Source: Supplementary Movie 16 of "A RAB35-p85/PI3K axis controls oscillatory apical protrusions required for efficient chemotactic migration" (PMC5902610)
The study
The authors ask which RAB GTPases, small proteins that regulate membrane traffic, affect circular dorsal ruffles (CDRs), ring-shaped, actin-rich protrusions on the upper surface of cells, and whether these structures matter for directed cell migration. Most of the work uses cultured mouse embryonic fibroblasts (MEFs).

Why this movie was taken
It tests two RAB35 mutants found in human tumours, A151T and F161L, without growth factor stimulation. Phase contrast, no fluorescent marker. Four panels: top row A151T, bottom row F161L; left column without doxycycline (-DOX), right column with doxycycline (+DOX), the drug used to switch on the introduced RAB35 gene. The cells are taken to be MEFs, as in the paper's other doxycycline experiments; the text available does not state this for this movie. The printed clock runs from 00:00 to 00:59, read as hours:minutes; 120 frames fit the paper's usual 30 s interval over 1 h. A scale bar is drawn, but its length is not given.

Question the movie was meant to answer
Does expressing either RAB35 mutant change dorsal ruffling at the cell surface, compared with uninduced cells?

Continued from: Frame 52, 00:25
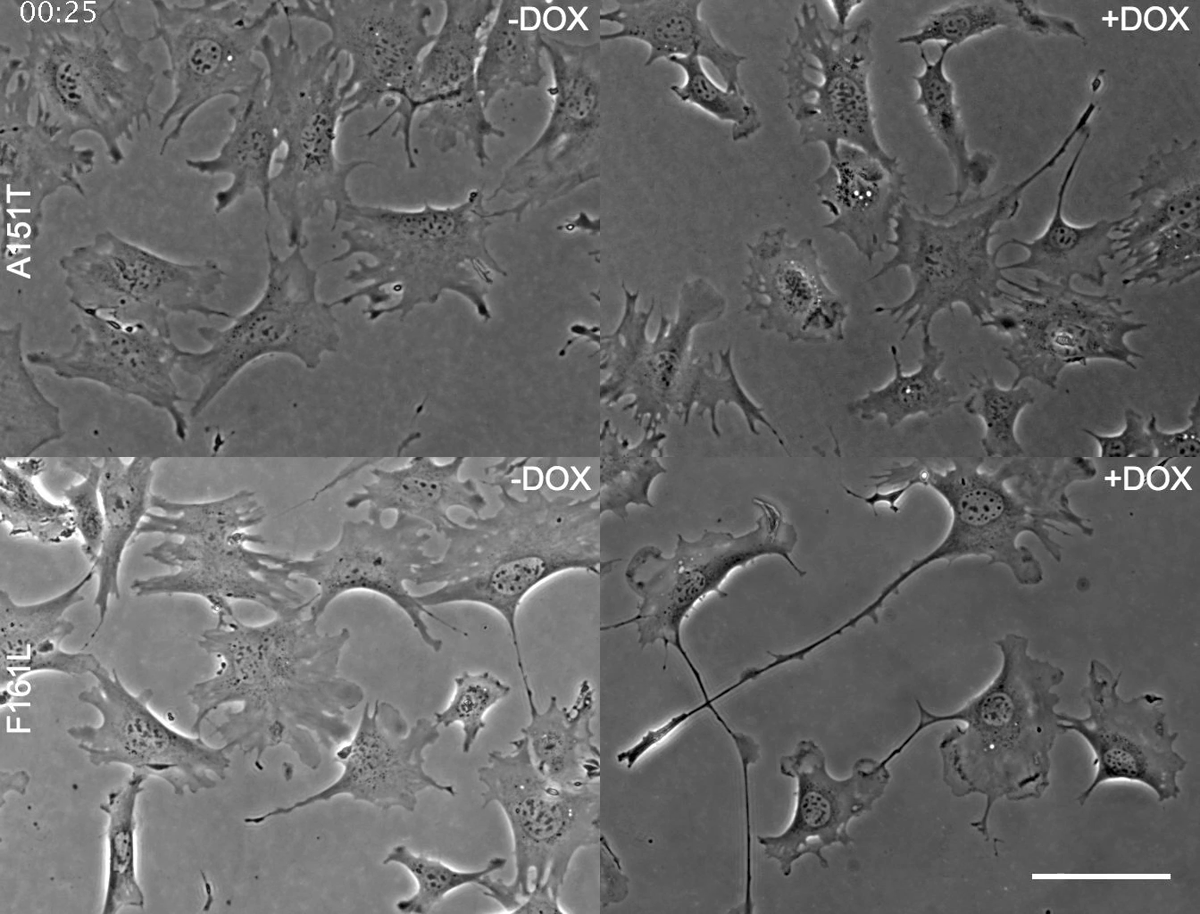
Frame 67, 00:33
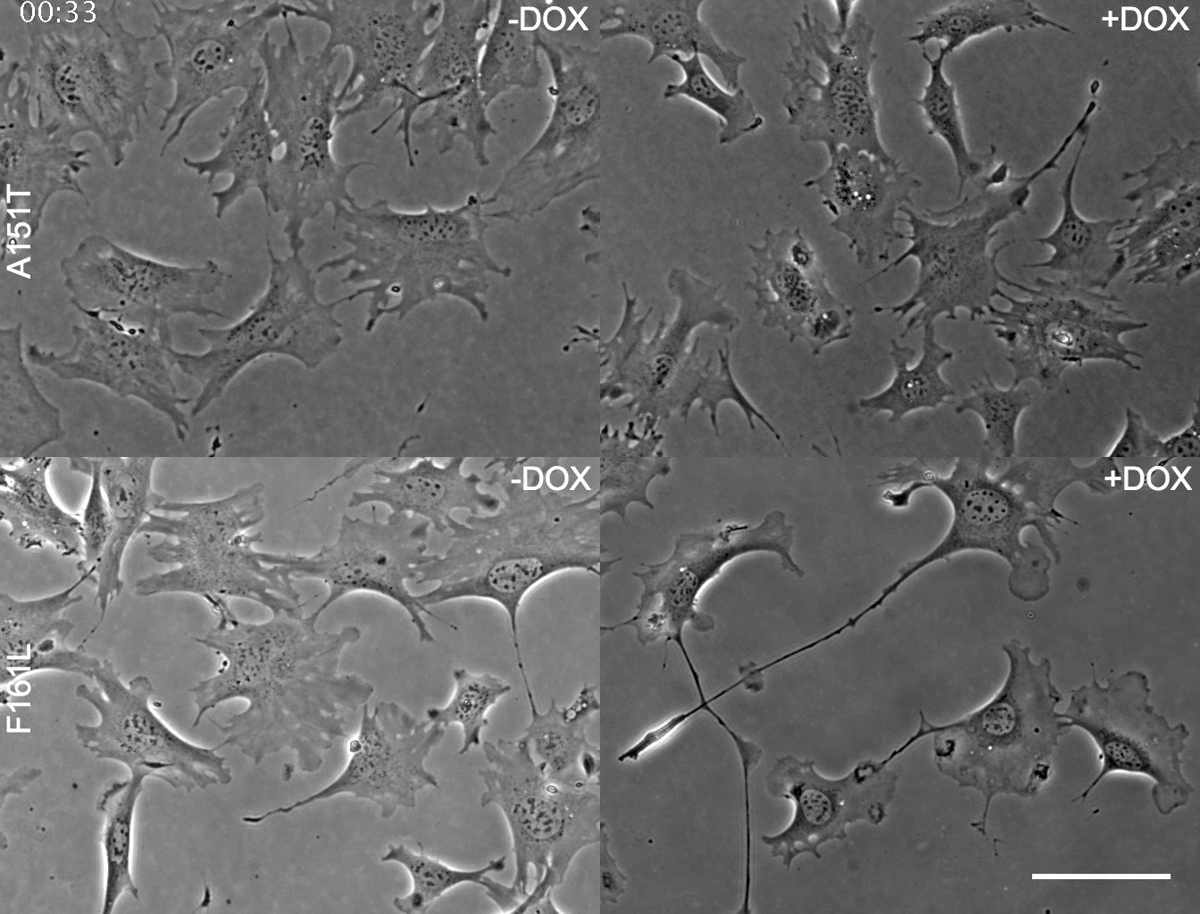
Dorsal folds in induced F161L cells are contracting into compact knots, as expected when ruffles close over their own cups. On the upper-left cell, a dark-edged loop at the lower lobe forms about 00:30, crumples within two minutes and ends as a granular knot with bright specks by 00:33. On the largest lamella, a fold on one side fades near 00:29, returns, draws into a knot and reopens as a small loop by 00:33, while another gathers at the lower margin. A long tail sprouts a small side flap, so actin assembly is not confined to the cell front.

In induced A151T, the isolated cell raises dark patches at both ends by 00:30; by 00:33 one is a small dark-rimmed ring and the other a knot. Its thin, spiky margin stays spread, so this is folding on an attached cell, not loss of adhesion. The tailed neighbour opens a ring at 00:30 that collapses to a patch within a minute or so.

Without doxycycline, an F161L ring narrows to a tiny vesicle by 00:30, a compact spot fades on another, and a dark edge knob becomes a phase-bright, rimmed body, perhaps a macropinosome or a bleb. Induced cells recur more often.

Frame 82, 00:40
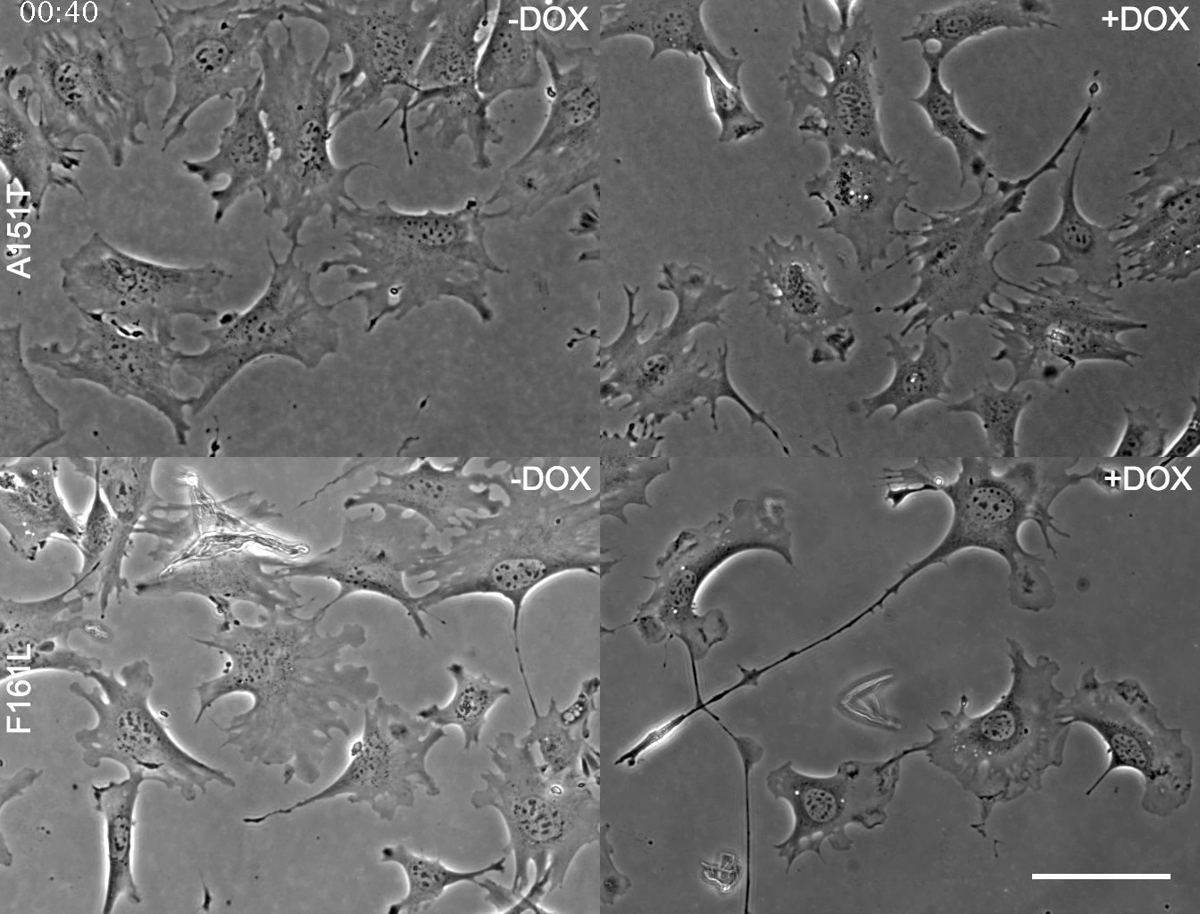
Ruffles in the induced F161L cells are resolving into probable macropinosomes. The largest cell's two marginal loops open into jagged folds within about a minute and flatten by 00:37, apart from a small fold that lingers by its tail. More phase-bright dots then sit around its nucleus than before, as expected if closing ruffles trap fluid, though no dot can be traced to one loop. Actin assembly also shifts elsewhere: the upper-left cell's folds spread into lamella while a flap by its concave rear enlarges and folds. A neighbour's rounded lamella gains a dark central patch, perhaps a small dorsal ruffle, and the tail's side flap crumples and shrinks to a bump.

The isolated induced A151T cell keeps a thin, spiky margin spread while the knot at one end opens into a larger folded lobe, so folding is confined to that end.

An uninduced F161L cell closes another small ring beside its nucleus: it sharpens at 00:34, contracts within a minute and leaves a brief bright spot, at nearly the same place as its rings near 00:03 and 00:15. Other uninduced cells mostly reshape their edges. Curved lines crossing the F161L panels are drifting material.

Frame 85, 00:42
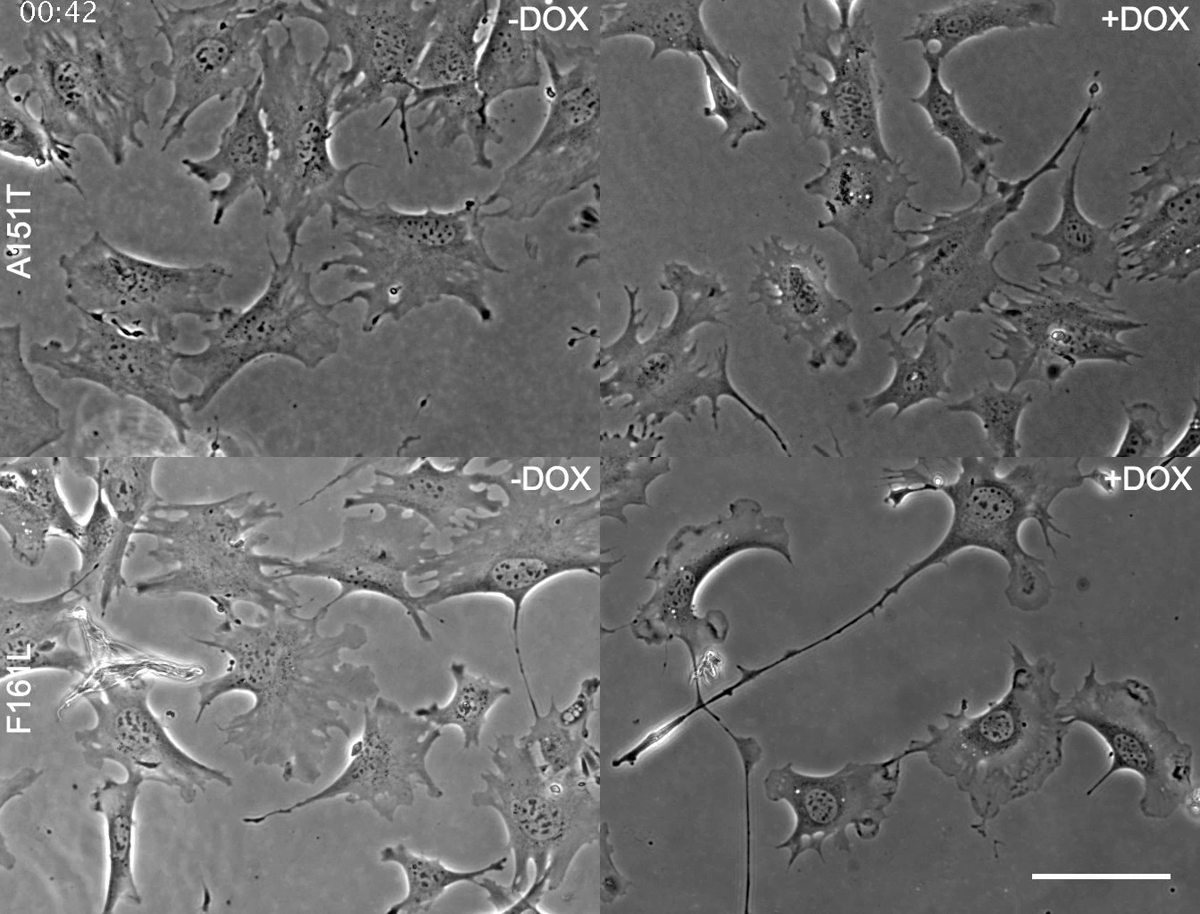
Actin-driven folding continues at the same margins in induced F161L cells, as expected if assembly keeps restarting there rather than spreading over the whole upper surface. The patch on the right-hand cell's rounded lamella, flagged as a possible dorsal ruffle, breaks into curved dark folds but does not become a wide ring. The largest cell's margin facing that neighbour changes its folds while most of its lamella stays flat, and the flap by the upper-left cell's concave rear remains curled.

In induced A151T, the isolated cell's knot loosens into a more rounded, lobed fold while its thin, spiky margin stays spread. This cell is therefore remodelling one end without losing its attachment, and no new phase-bright vesicle shows that the fold has sealed.

Uninduced cells mostly keep their outlines, although a faint dark patch on one F161L lamella disappears, probably another small baseline ruffle. The large crossed lines passing over these cells are drifting material. Two minutes adds recurrence, not a clear CDR.

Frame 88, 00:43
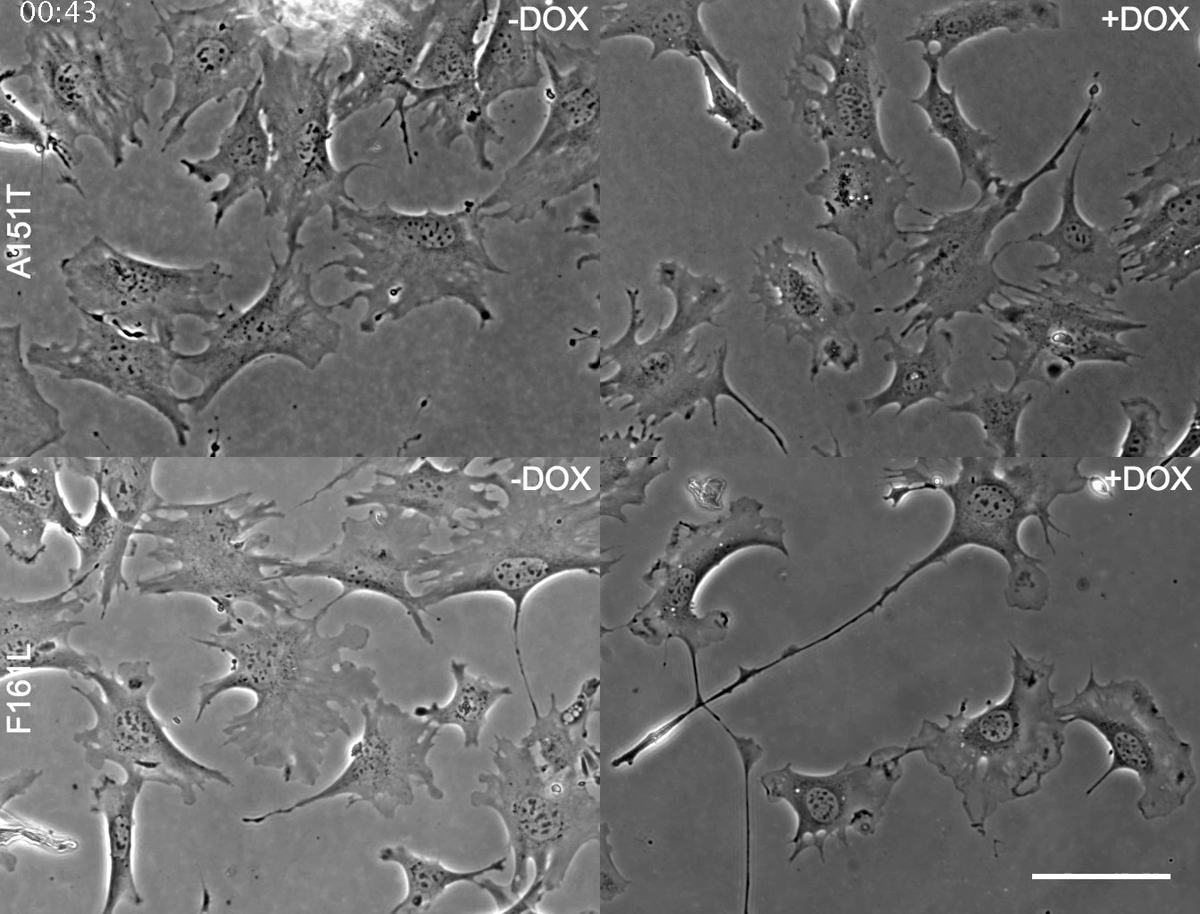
Induced F161L cells are taking down one set of ruffles while starting another, within about a minute and a half. On the right-hand cell, the loop and curved folds break into dark fragments and then mostly flatten into a smoother lamella. This supports a short-lived small dorsal ruffle, although no new vesicle shows that it sealed. The smallest cell's loop at its lower margin crumples into dark folds, while the largest cell gains a dark patch on its upper arm, probably renewed actin assembly. The upper-left cell's flap shrinks to a small hook, so that fold is also being retracted.

In induced A151T, the isolated cell's knot tightens and then loosens again while its spiky margin stays spread, so it is active but not resolving into a ring.

Without induction, one F161L cell raises a dark patch near one end at about 00:42 that condenses to a compact spot by 00:43, a baseline ruffle on the same time scale. The other uninduced cells hardly change; the bright tangle crossing the A151T panel is drifting material, and the cells beneath reappear intact. The contrast still favours induced F161L, through the number of small, local ruffles.

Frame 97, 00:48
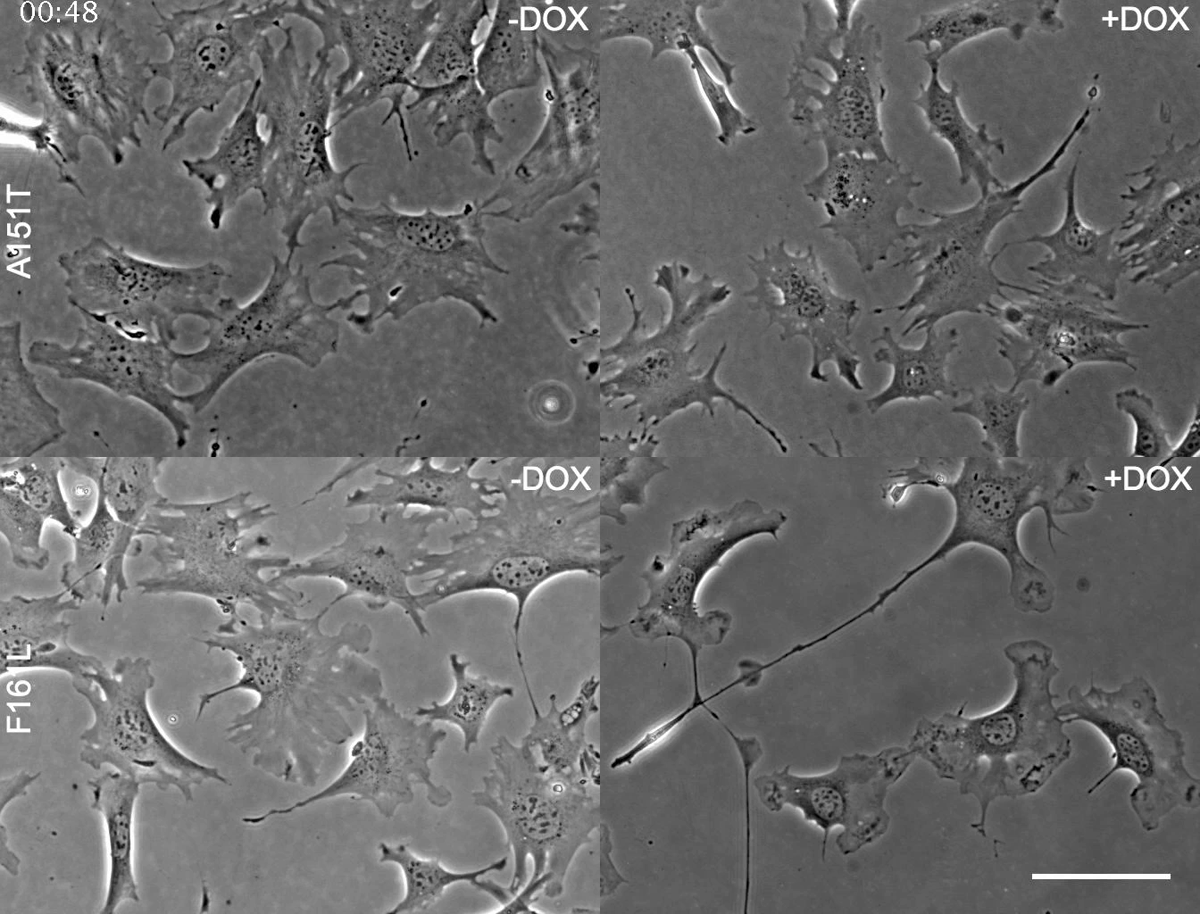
Induced F161L cells are redirecting protrusion, with actin assembly building lamella on one side as another folds up or withdraws. The smallest cell replaces its spiky lower margin with a broad, thin lamella from about 00:45, while dark folds gather on its opposite arm. The largest cell's upper arm swells into a rounded lamella as its lower sheet narrows to a pointed process with folded edges. The upper-left cell's hook has regrown into a wider, ruffled flap, so its shrinkage was temporary. The long tail's bump turns into a dark knob near 00:44 and then a paler, dark-rimmed body, perhaps a cup or a swelling.

In induced A151T, the isolated cell's knot rounds up with a bright centre at 00:44–00:45, then opens into two dark-tipped processes. It may have closed briefly, but no lasting vesicle remains.

The clearest complete ring is uninduced: an F161L cell raises one beside its nucleus at 00:44, and within two minutes it contracts and leaves a bright spot, again at the site of its earlier rings. In uninduced A151T, one process gains a dark tip, and a neighbour raises a marginal patch by 00:46 that then shrinks. Baseline ruffling persists beside induced F161L's repeated lamellar turnover.

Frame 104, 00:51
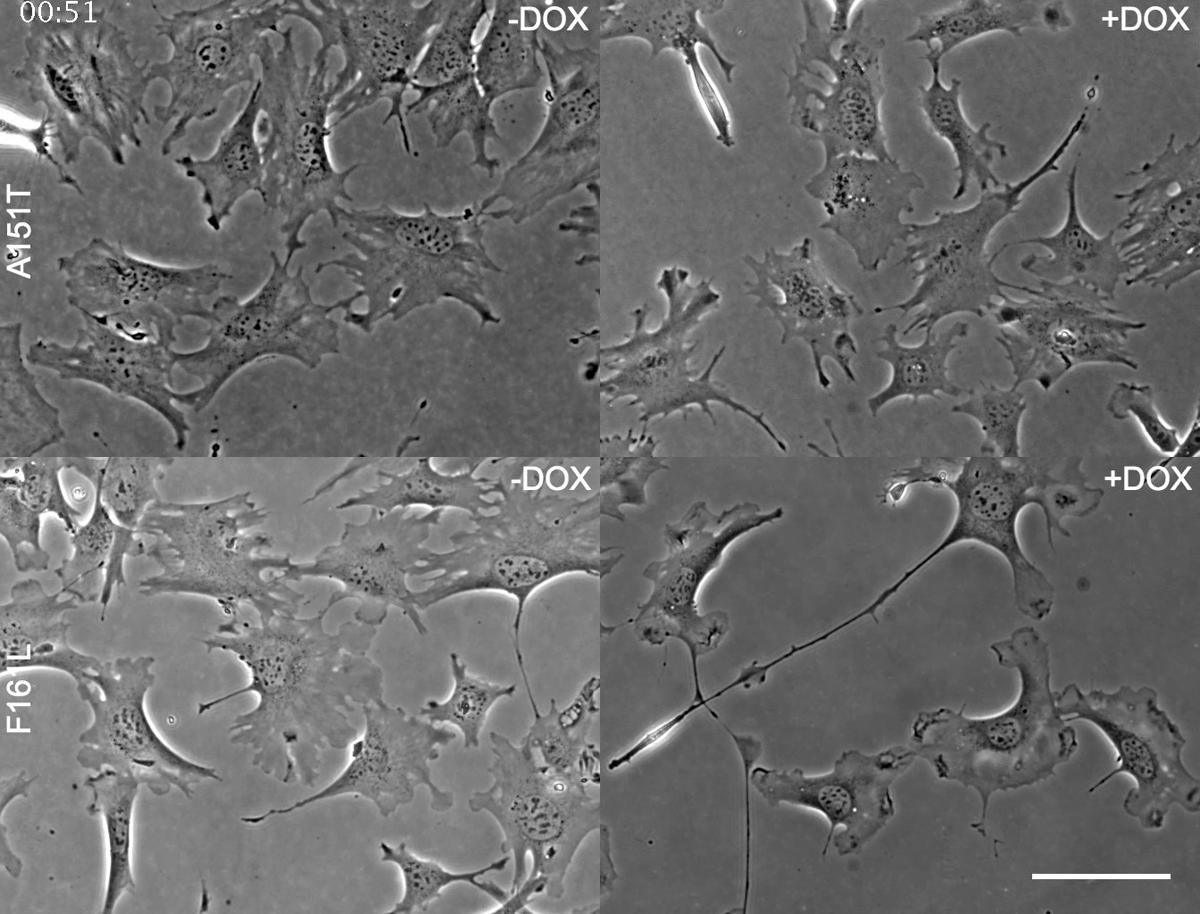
Dorsal folds on the induced F161L upper-left cell are condensing and partly closing, as expected when actin beneath the upper membrane assembles and is then dismantled. Its string of dark folds breaks up within about a minute, a small loop forms at one end of the lamella by 00:50, crumples about half a minute later, and shrinks to a dark patch. This resembles a brief small dorsal ruffle, without a clear vesicle to show sealing. The smallest cell's folded arm flattens into thin lamella, the largest gathers folds around its lower sheet, and the tail's dark-rimmed body shrinks to a bump, favouring a transient swelling or fold.

In induced A151T, the cell with two dark-tipped processes raises a small marginal loop that collapses into a fold, while the spindle-shaped cell's flared foot tapers abruptly, probably as adhesions release.

Uninduced A151T also runs a full ruffle cycle: a dark ring rises on one cell's lamella at 00:48, thickens, draws into a small pale-centred loop at 00:50 and is gone by 00:51. No lasting vesicle marks sealing. Small-ruffle turnover thus continues in both conditions, more often in the induced cells.

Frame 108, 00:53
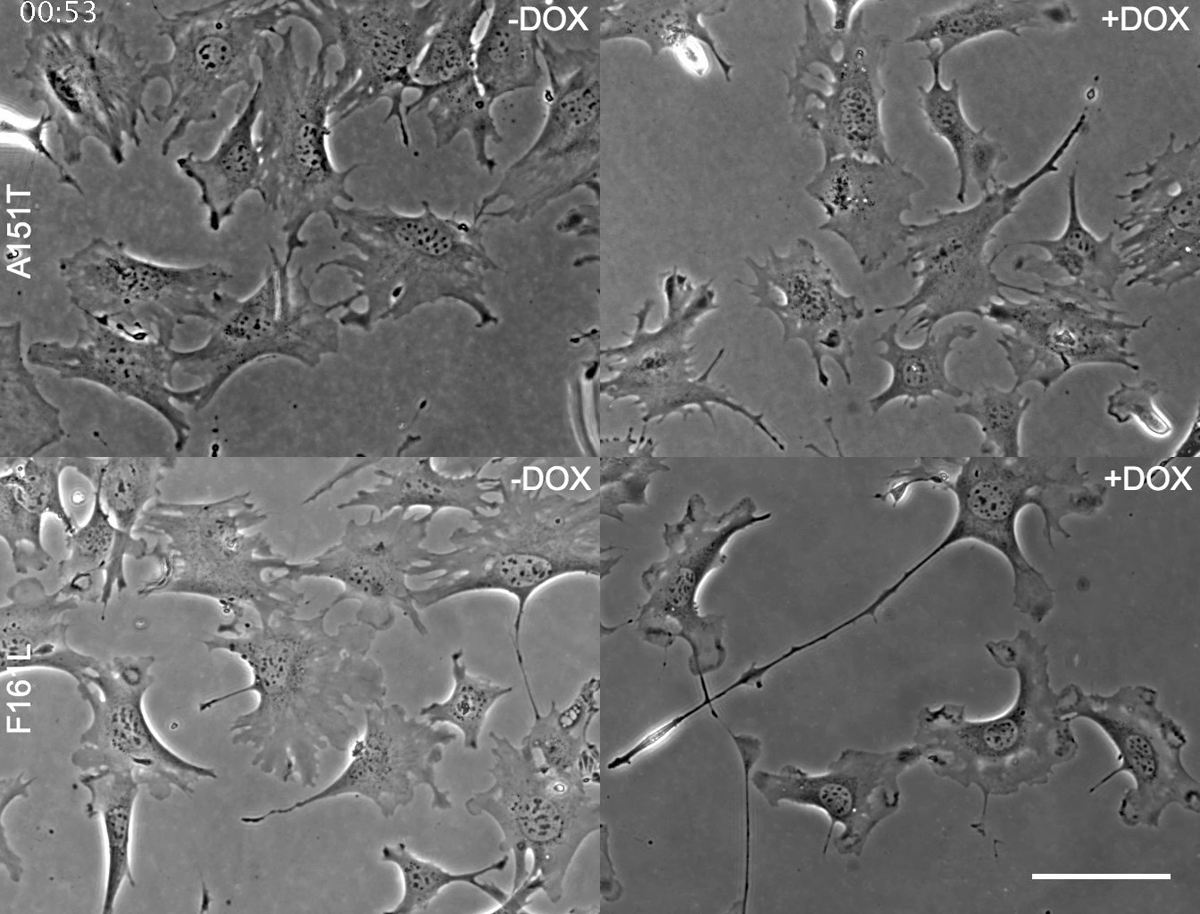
A dorsal ruffle as wide as the nucleus rises on the tailed, induced A151T cell. A dark ring appears on the lamella beside the nucleus at about 00:52 and broadens until 00:53. This is the clearest CDR-like ring in the panel, probably a local burst of actin assembly under the upper membrane.

Adhesion release is the fastest process. A narrow, phase-bright cell at the upper edge recoils to a short, bright body within half a minute at 00:52, and about a minute later a narrow cell at the opposite corner shortens too. Slow stretching followed by recoil fits adhesions giving way under actomyosin tension. The isolated cell's small loop condenses into a round dark spot that then partly spreads, while the process beside it thins and withdraws.

In induced F161L, the upper-left cell smooths its lower folds as its opposite margin gains new ones, and the largest cell's rounded upper lamella acquires a dark, curled patch, probably renewed actin assembly.

Uninduced A151T cells barely change, and the paired lines crossing them are drifting material. In uninduced F161L, one process narrows to a taper and another cell starts a faint ring near one end. Induced cells remain more active.

